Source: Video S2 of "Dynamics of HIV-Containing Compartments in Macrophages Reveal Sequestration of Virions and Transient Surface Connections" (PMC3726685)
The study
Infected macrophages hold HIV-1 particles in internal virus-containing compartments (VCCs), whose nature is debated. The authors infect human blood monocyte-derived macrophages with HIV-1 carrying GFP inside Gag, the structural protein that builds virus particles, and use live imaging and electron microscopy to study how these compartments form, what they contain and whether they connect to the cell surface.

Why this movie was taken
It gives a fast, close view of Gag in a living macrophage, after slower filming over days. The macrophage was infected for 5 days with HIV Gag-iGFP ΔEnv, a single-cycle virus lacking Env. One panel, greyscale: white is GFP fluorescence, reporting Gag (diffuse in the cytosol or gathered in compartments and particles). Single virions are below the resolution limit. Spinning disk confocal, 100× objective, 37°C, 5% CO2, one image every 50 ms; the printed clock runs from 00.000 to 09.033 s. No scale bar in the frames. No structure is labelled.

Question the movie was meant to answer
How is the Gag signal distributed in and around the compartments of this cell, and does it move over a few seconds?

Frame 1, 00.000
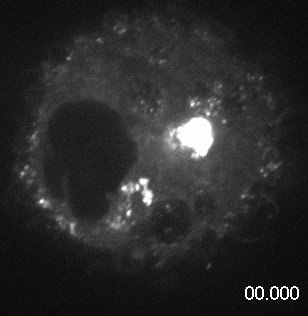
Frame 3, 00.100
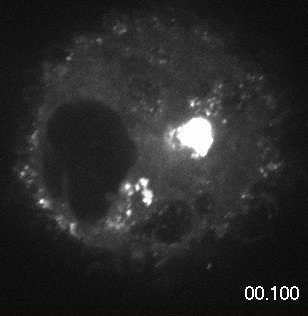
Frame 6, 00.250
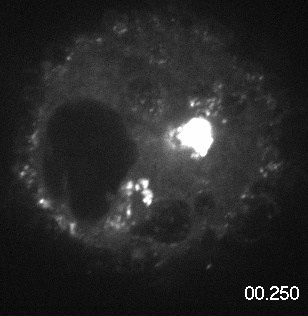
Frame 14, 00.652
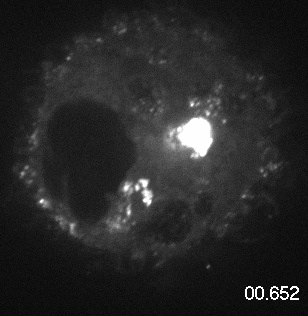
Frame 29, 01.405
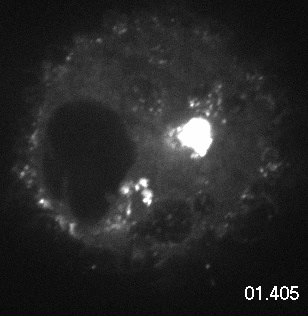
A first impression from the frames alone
Sparse Gag spots appear to float freely in the lumen of vacuoles. Seen: faint spots appear, change place and vanish inside both dark round areas within one or two frames, with several visible at 0.00, 6.17-6.42 and 7.48-7.53 s and few at 3.6 or 9.03 s. The notes found that the flicker fills the vacuoles and falls at the rim. Established: macrophages form large fluid-filled macropinosomes and vacuoles. Inference: these may hold loose virus particles, either recaptured from the medium or budded into the vacuole. This would be a sparse virus-holding space distinct from the dense VCC, with particles not held to the membrane.

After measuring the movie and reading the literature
Loose HIV Gag spots move inside macrophage vacuoles
Faint spots of HIV Gag really do move about inside dark vacuoles of this one infected macrophage, but the source paper already describes this as its 'sparse' type of virus compartment and published the movie to show it.

An HIV-infected macrophage stores virus in internal compartments, some packed and still, others nearly empty. The first reader saw faint Gag spots moving in two dark vacuoles and suggested loose particles in a sparse space distinct from the dense compartment.

Tests that could not be run come first. One focal plane, no virion or membrane marker and no dextran mean that virion identity, exact position and origin are untested here. No other movie films sparse compartments fast enough for a repeat. Everything below is one cell.

The spots are real in both named vacuoles. They average 2.2 and 0.7 per frame, against none in 181 frames in nucleus, cytosol or background. They move: the correlation peak doubles in width in one 50-ms frame, in each half of the movie, while static dots hardly widen. In the large vacuole they fill the dark area from centre outwards and vanish beyond the clean rim. Simulated particles in the volume give that pattern; particles sliding on the wall do not, whether focus is central or near the roof. One mismatch remains: the outermost shell holds fewer spots than the volume model predicts. A third dark area behaves alike; a fourth, at (147,95), widens little and seems dominated by slow puncta. Rich and poor moments are count scatter.

The best explanation is virions or small clusters moving in sparse virus compartments. Whether they budded there or were recaptured is open; published work shows that added particles can reach such compartments.

The source paper already says this. Its abstract reports few motile particles in early compartments and the Video S2 legend describes fast movement in half-empty ones. Fig. 1B appears to show this cell, flipped, with the arrow on the fourth area rather than on the reader's vacuoles. Sparse compartments were defined by internal movement and counted: 72% at 3 days, 33% at 7. Fig. 6B-C follows a sparse compartment that becomes dense, and the model in Fig. 7 has compartments filling. This disfavours a separate kind of space.

I first proposed that the spots move ten times more slowly than virions in water. My own measures disagree: peak width fits 0.3-0.6 um2/s, amplitude decay fits about 2.5, with pixel size and exposure assumed. That claim is withdrawn to a weak lead. The finding is sound but ordinary: it is the message of the movie.

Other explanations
(1) Particles sliding on the vacuole wall: simulated wall profiles miss the observed spread either at the centre or beyond 0.7 of the radius; about 4%, as a mixture is not excluded and only the large vacuole was tested.
(2) Cytoplasmic puncta above or below: 0 spots in cytosol patches and a drop at the rim speak against; one plane, so about 5%.
(3) Noise, compression or focus flicker: matched controls zero, counts in the two vacuoles uncorrelated (r = 0.05); under 1%.
Readings of origin and kind, not of motion: (4) recaptured virus in a macropinosome: untested; added VLPs do reach VCCs in another study. (5) A space distinct from VCCs: disfavoured, since the paper classes such compartments as VCCs and follows one sparse compartment becoming denser, later shown by EM to be a dense VCC (Fig. 6B-C).

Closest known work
Nearest: PMC3726685 (source; passages and seven figures opened): same movie, same phenomenon, same reading. Left as new: only numbers for this cell and the note on which vacuoles move most.
PMC5298340 (passages opened): Env-less Gag-GFP VLPs reach VCCs through Siglec-1; makes recapture possible, lumen motion not seen in passages read.
PMC3751737 (passages opened): Gag-GFP compartments stable over an hour, Gag more mobile after latrunculin; different timescale.
PMC2267008 (passages opened): live Gag in macrophages over minutes, no fast lumen motion in passages read.
PMC7365954 (passages opened): HIV-2 virions accumulate in VCC lumen, by EM.
PMC11925468 (search summary only): particle uptake and VCC formation.

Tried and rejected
Noise, repeated frames, shared focus flicker: rejected. Pulses of spots: count scatter. Bleaching as full cause of the late fall in the large vacuole: not supported by the scaled threshold. My first statement that four areas behave alike: withdrawn for (147,95). My first diffusion value: withdrawn as a single figure. Linked tracks: 58% last one frame, links cut at 6 px, so rim reflection could not be tested. S3 'dark' patch: few detections with skew 9.8 under an overlaid arrow, not counted.

